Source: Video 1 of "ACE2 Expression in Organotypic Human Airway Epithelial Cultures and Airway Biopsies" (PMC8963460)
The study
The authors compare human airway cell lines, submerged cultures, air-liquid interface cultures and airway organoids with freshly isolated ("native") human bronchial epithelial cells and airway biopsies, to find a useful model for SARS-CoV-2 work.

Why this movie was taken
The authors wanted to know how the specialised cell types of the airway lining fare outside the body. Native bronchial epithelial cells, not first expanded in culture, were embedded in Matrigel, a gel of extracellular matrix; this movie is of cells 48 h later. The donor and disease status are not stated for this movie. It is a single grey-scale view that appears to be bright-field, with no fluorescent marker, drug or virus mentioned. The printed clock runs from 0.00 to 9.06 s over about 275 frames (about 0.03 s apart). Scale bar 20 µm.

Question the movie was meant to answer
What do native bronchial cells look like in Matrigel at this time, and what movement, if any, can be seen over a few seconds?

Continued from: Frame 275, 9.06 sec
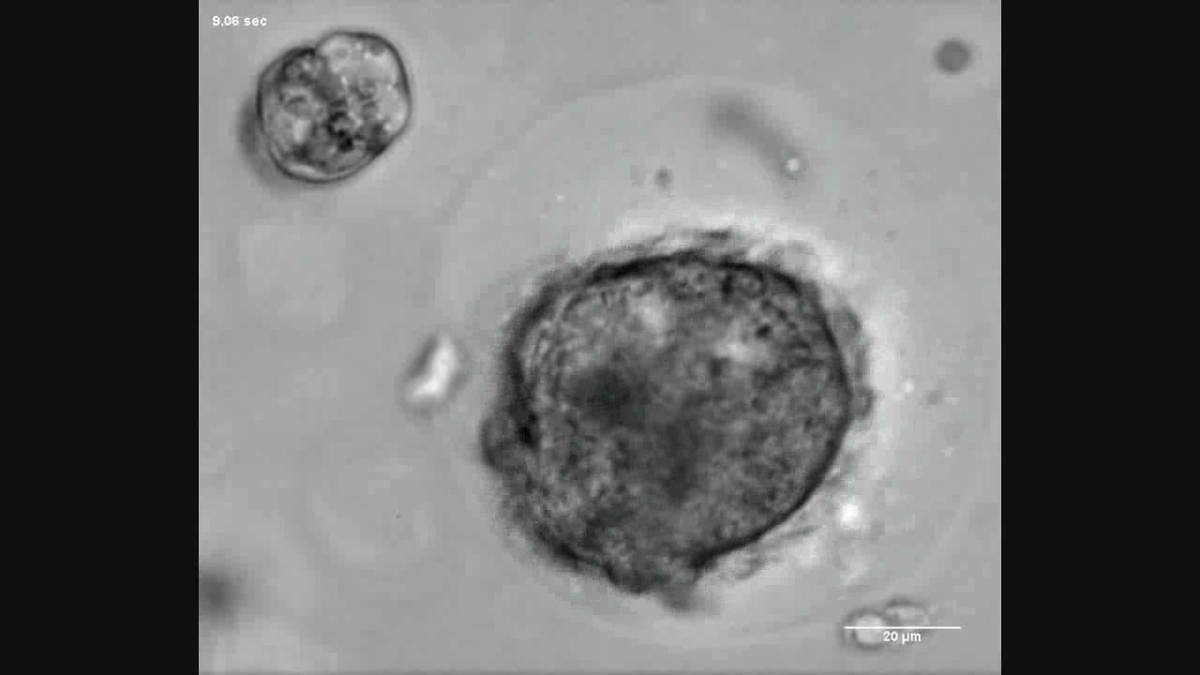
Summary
Ciliated cells in this native bronchial cluster kept beating throughout the 9 s recording. Dynein-driven bending is the expected motor, which implies that the cells still make ATP and have working axonemes. From the first frames (0.00–0.03 s), tufts on the upper and lower-right surfaces began to sweep while the cell bodies held still. A moving layer about 5–6 µm deep persists with no obvious pause. Its rate is steady but differs by patch: about 7.9 Hz on the upper surface and 8.4–8.8 Hz elsewhere, a beat of roughly 0.12 s. Neighbouring patches are not phase-locked. The closely spaced opening images make a hidden faster beat unlikely.

The cilia also appear to drive fluid in a surrounding pocket. One sphere about 7 µm across can be followed for most of the movie. It runs up the lower-right and right flank at one focal depth and comes back at another, with lower turns near 0.9, 3.2 and 5.3 s and probably 7.9 s. The brief crossings in the kymograph are mostly this sphere passing and returning. Above the cluster, a smaller particle makes loops of about 1.2 s. These are local eddies; a single circulation round the cluster is not shown. The cluster keeps its form and makes no net turn beyond about a degree, but it rocks as a unit by about a degree at roughly 9 Hz, with a slower sway.

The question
The movie answers most of the question clearly. At 48 h in Matrigel, native bronchial cells form a compact cluster about 60 µm across, with outward-facing cilia and no clear lumen. The paper's other movie of such cells, at 14 days, shows a hollow structure instead, still with some beating along its outer edge. Ciliary movement shows best between 0.00 and 0.12 s, about one beat. The sphere's round trips (for example 3.2 to 5.3 s) support cilia-driven flow. The beat rate lies within the 7–11.5 Hz reported for healthy nasal explant spheroids (PMC5364668), though this donor's health is unknown.

It answers only partly how the specialised cell types fare. Some ciliated cells clearly remain active, but secretory and basal cells cannot be identified without markers. Stroke direction and depth of the flow remain unresolved. One cluster from one unspecified donor cannot show how typical this is.

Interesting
The ciliated cluster sits off-centre in a rounded space about 95 µm across, and fast movement stops near its edge. The cells may have made the space by secretion, matrix digestion or ciliary stirring, or it may date from embedding. A fluid pocket is likely; its origin is a guess. Time-lapse from embedding, labelled matrix, and protease or dynein inhibitors would test this.

The cluster rocks without spinning. In nasal explant spheroids, some spin and others beat without rotating (PMC5364668). Elastic matrix contacts out of view, or opposing patches beating at different rates, could hold this one; I cannot choose between them. Imaging matrix contacts, mapping basal-foot orientation and loosening the gel would help. Imaging above 200 frames per second would resolve the stroke phases, and fast volumetric bead tracking would map the eddies.

The neighbouring body has no outer fringe, yet a spot just inside its rim flickers irregularly about 3.5–5.5 times a second. A few cilia beating into a small enclosed space are a possible cause, but this is a guess; acetylated-tubulin staining would test it.

